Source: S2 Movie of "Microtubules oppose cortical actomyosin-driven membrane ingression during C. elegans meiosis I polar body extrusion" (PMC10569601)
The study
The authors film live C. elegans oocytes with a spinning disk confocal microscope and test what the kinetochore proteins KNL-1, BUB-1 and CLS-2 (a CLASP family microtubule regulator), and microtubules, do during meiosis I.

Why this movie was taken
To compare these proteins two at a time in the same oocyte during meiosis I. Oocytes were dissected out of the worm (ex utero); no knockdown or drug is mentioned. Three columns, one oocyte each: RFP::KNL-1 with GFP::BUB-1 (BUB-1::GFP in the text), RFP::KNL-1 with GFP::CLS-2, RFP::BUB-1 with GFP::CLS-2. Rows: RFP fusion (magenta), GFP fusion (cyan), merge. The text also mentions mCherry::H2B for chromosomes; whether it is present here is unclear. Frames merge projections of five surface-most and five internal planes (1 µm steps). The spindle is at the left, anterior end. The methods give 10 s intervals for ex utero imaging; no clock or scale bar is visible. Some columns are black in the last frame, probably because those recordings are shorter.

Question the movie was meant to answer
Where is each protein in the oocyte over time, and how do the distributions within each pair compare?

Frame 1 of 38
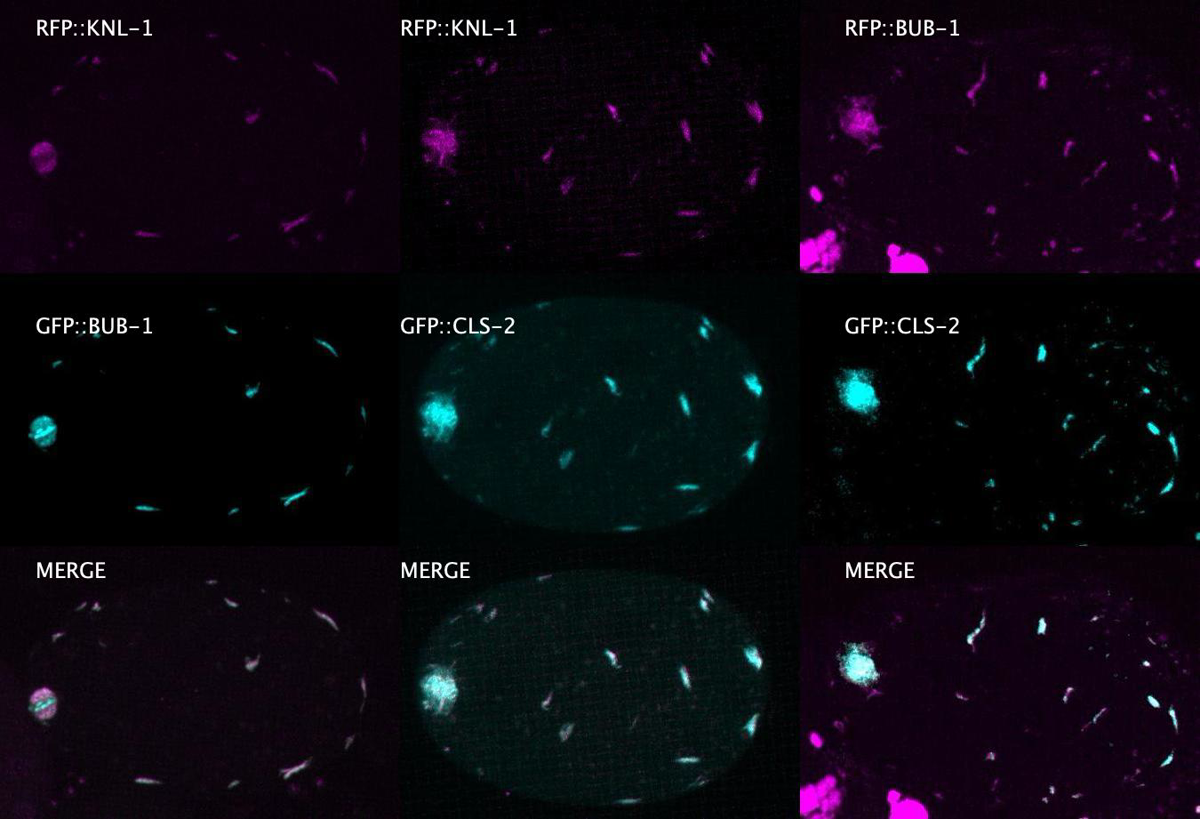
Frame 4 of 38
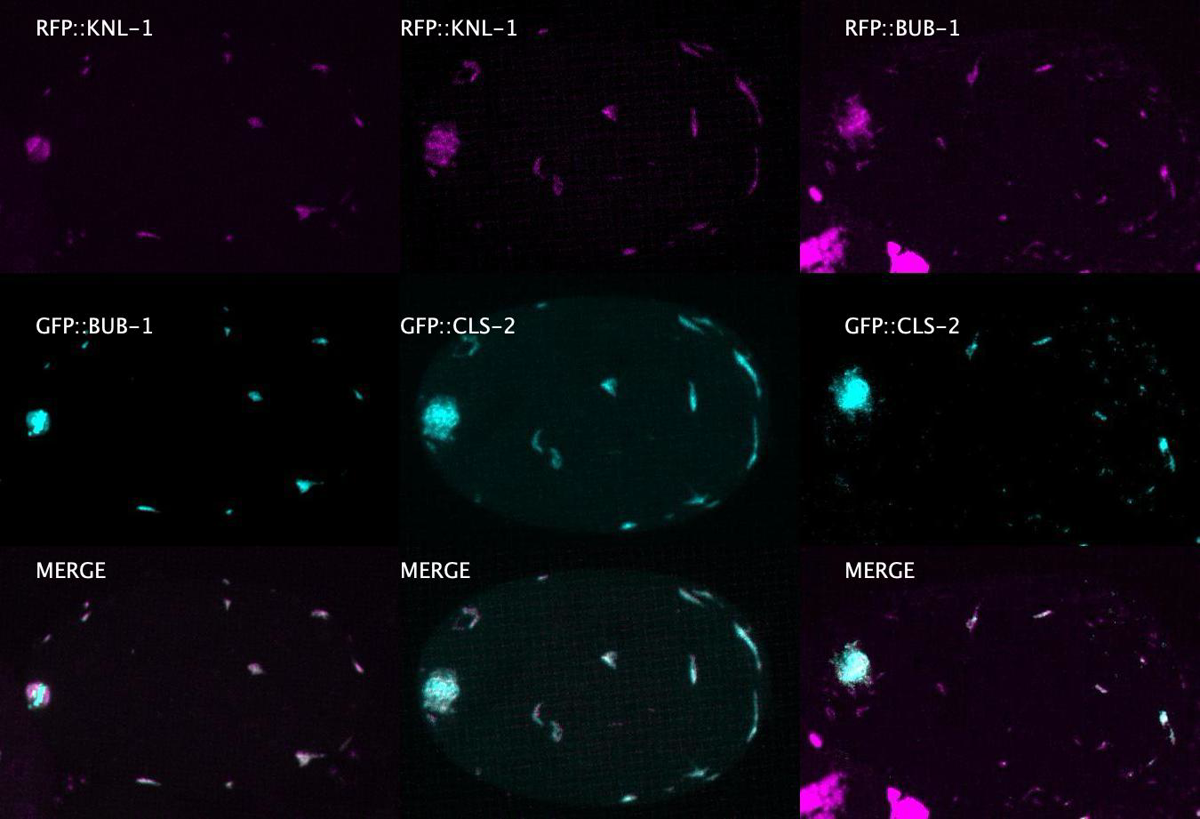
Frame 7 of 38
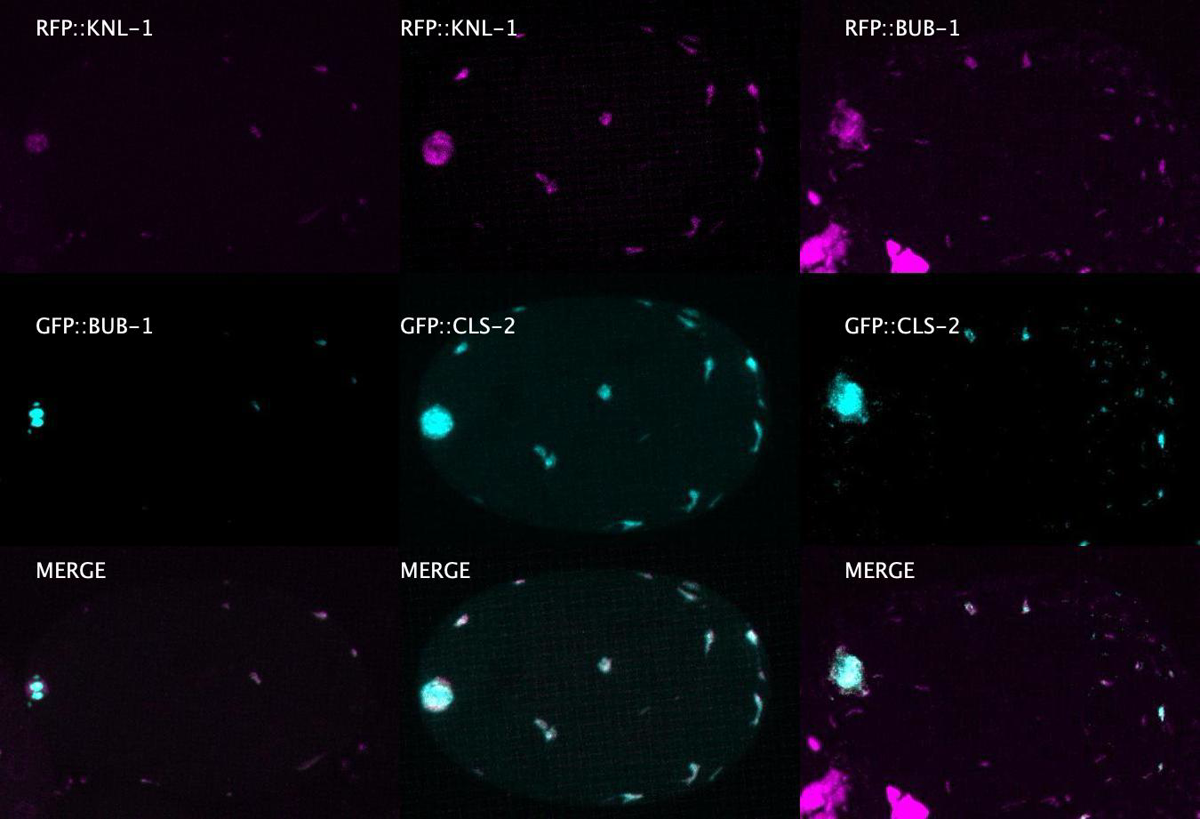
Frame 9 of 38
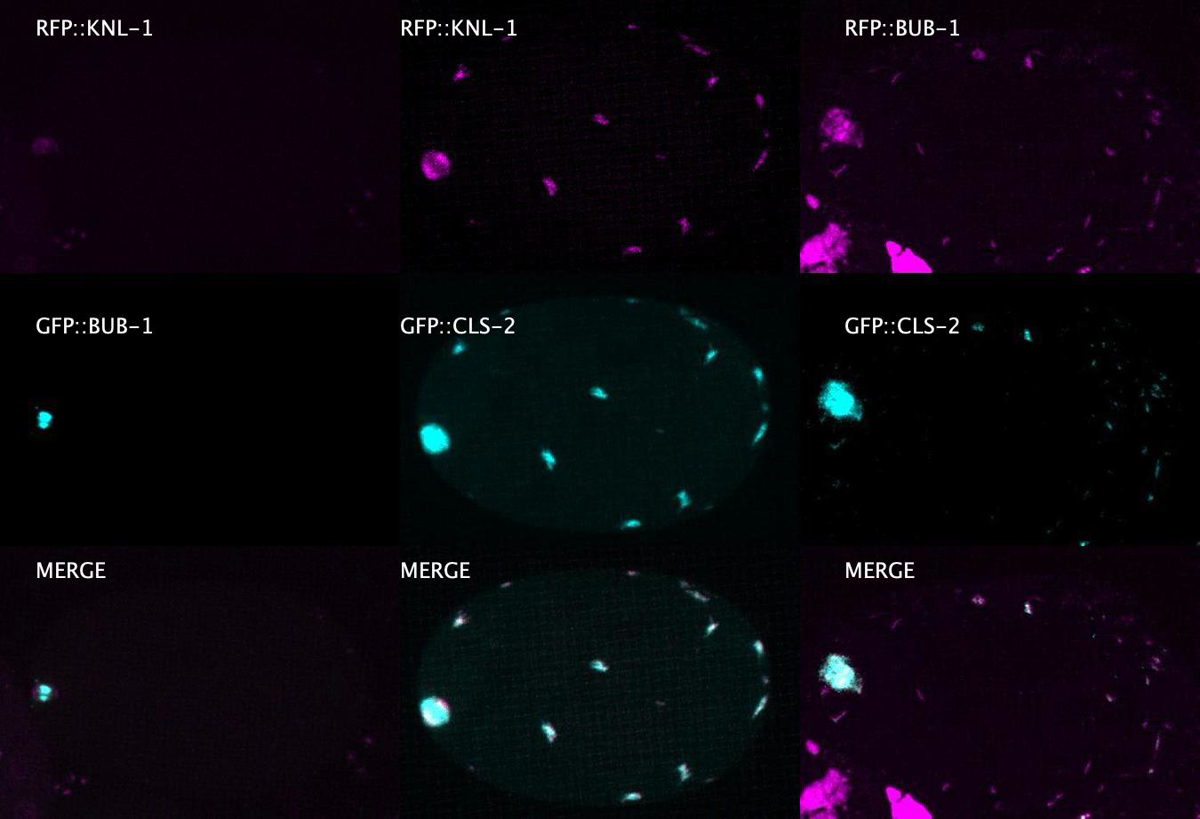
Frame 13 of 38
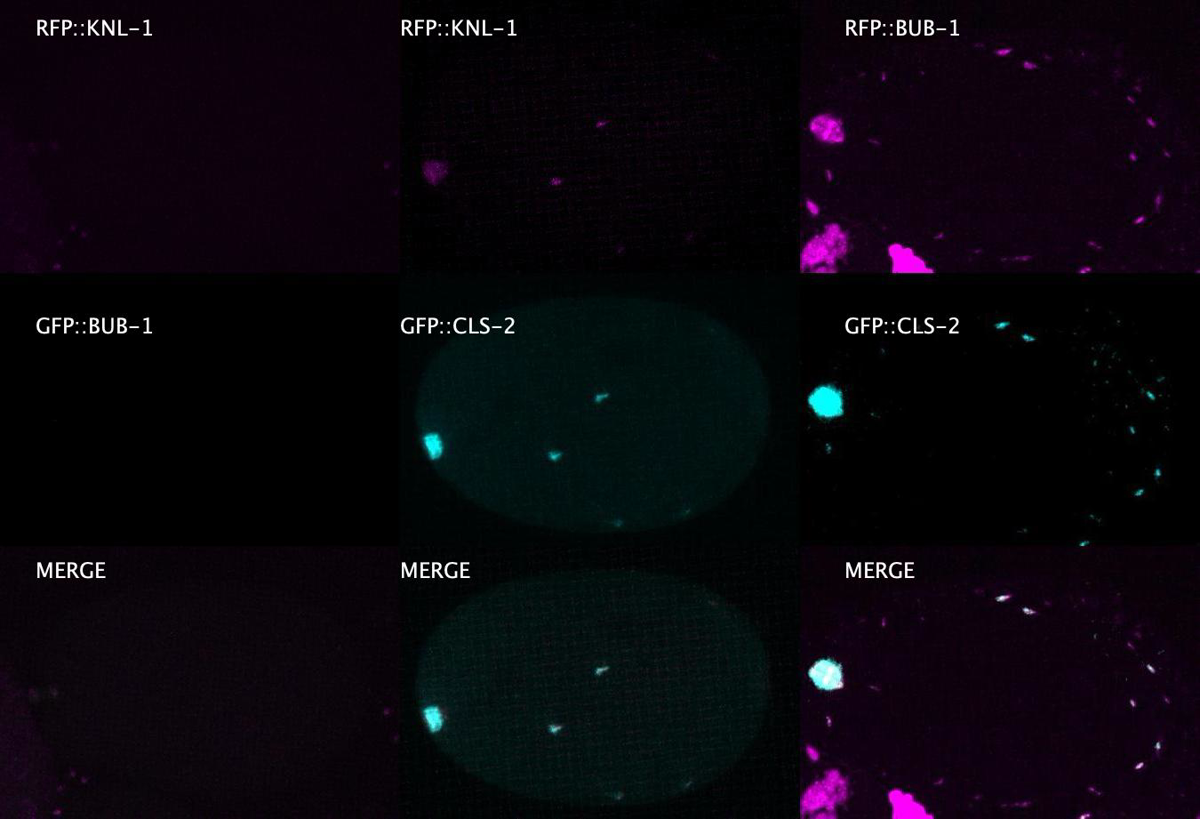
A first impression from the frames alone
Open or looped linear elements collapse into single compact bodies before they dissolve. Seen: some elements are not simple rods. One near the anterior cortex is an open polygon-like loop in frame 4, becomes a patch in frame 5 and a small compact body by frames 6-7. An interior element also looks hollow or bent in frames 1-5 and becomes compact later, and one interior rod is almost a round spot in frame 12, just before it disappears over frames 13-14. KNL-1 and CLS-2 share these shapes. Inference: the elements may be flexible filaments or sheets that fold up, or condensate-like assemblies that round up as their internal order is lost. A stiff polymer that simply depolymerised from its ends would not be expected to close from a loop into a dot. Rotation in projection is the main alternative.

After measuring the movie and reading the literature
Kinetochore protein filaments clump up before they dissolve
In one worm egg, two of four measured sites showed thread- or loop-like clusters of kinetochore proteins bunching up or merging into compact bodies before vanishing at anaphase, a change already described in print; whether microtubules cause the bunching is only hinted at.

Cytoplasmic linear elements in C. elegans oocytes are ROD-1-dependent assemblies of outer kinetochore proteins. The first reader saw loops or bent threads become compact dots before vanishing.

In the middle oocyte I measured four sites; two show this. The anterior-top element is an open C in frame 4 (solidity 0.69) and compact by frame 6 (0.94), with no lasting signal loss before frame 9. It was still entering or assembling in frames 1-3, and a ring fit does not prove a closed loop. The interior case is not one loop folding: two elements touch in frame 7 and are one by frame 8. Their summed KNL-1 stays at 16-19 thousand units to frame 11 while area falls by a third; CLS-2 rises about 60%. Signal drops in frames 12-13. A third site stays a rod and shrinks with its signal; the fourth is irregular without a loop. Population shape trends are weak, and I traced no loop-to-dot event in another control oocyte.

So bunching or fusion precedes loss of protein at two sites in one oocyte. Tilt in projection could still explain the single element, but hardly the merger. No 3D or material test is available, so flexible filament versus condensate stays an inference.

The authors' nocodazole movie offers a hint about cause. Two loops in one oocyte keep their size while fading, and long arches look similar in another. At half signal, tracked elements keep 60-90% of length in six nocodazole oocytes against 50-56% in three controls. But when starting length is matched the ranges overlap (73-89% against 50-75%). A need for microtubules is therefore not shown.

The basic finding is in the source paper: elements fuse, fragment and become less linear and more patch-like, visible in Fig 2 and S1 Fig. Fig 3 already contains loops. S2 Fig shows rods that stay rods over 40 s. The nearest other paper, PMC13245919, names a condensed stage in which long elements collapse into consolidated structures, and shows they hardly move without microtubules. The source reports longer elements in nocodazole without quantifying it.

Verdict: partly confirmed, already reported, low interest. What is left as new is one merger with held KNL-1 signal and two nocodazole loops that fade open. Single-element 3D tracking with and without microtubules would decide it.

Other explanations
1. Tilt of a flat patch or rod in projection. For: maximum projection, 1 um steps, no 3D; the thin bottom element may be a patch seen edge-on. Against: two bodies become one with summed KNL-1 held. Likely enough for the single top element: about 0.3.

2. Depolymerisation from the ends. For: the bottom element's area and signal fall together, and so do all elements in frames 12-13; S6 controls halve length as signal halves. Against for the two compacting sites in frames 4-11: signal not lost. As sole cause there, about 0.1; as a major part of late shrinkage, likely.

3. Condensate-like rounding from lost internal order. For: one near-round spot (frame 12). Against: irregular shapes until frame 11; the nocodazole ring fades without becoming a drop (1 oocyte). About 0.1. No material test exists.

4. Arrival from unprojected planes or assembly from fragments. For: top element's signal grows in frames 1-4. About 0.25 for that element; also a possible source of the CLS-2 rise.

5. Display, bleaching, saturation or compression. Two channels share the shapes; a few CLS-2 pixels saturate in frames 8-12, so CLS-2 sums there are lower bounds. <0.05 for the shape change.

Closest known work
Nearest: PMC13245919 (J Cell Sci 2026, opened). Same: long elements last about 161 s 'before collapsing into consolidated structures' and compact into 'condensed' elements (2.11 um, N=13). Differs: around ovulation, in clusters with cortical granules, in utero; ours is ex utero just before anaphase. With tba-2(RNAi), elements are shorter and relatively immobile, without vesicle clusters; long ones form after APC/C arrest. Not in the passages I read: signal per element through compaction, or loops fading at constant radius.

PMC10569601 (source, opened): fusion, patch-like change, longer in nocodazole; no single-element tracking found.

PMC6224608 (Pereira 2018, passages opened): ROD-1 filament self-assembly; accounts for polymer nature, not compaction.

PMC10760073 (preprint, passages opened): proteins leave linear elements at anaphase and APC/C is needed for separase to leave; accounts for timing, not shape.

Left as new: only the semi-quantitative detail that KNL-1 is held through one merger, and 2 nocodazole loops in 1 oocyte that fade without filling in.

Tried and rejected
Closed loop in the main movie: ring fit found no reliable hole, although the same fit finds the nocodazole ring clearly, so narrowed to open or hollow-looking. Whole-panel aspect ratios: noisy, contaminated by label text, not steadily falling. First top-element window included label text and was redone. Scripts in checks returned nothing. Fixed control crops in S6 uninformative. Earlier five-oocyte length comparison (no overlap) was replaced by six oocytes with length matching, which weakens it; the earlier rank-test p value is withdrawn.

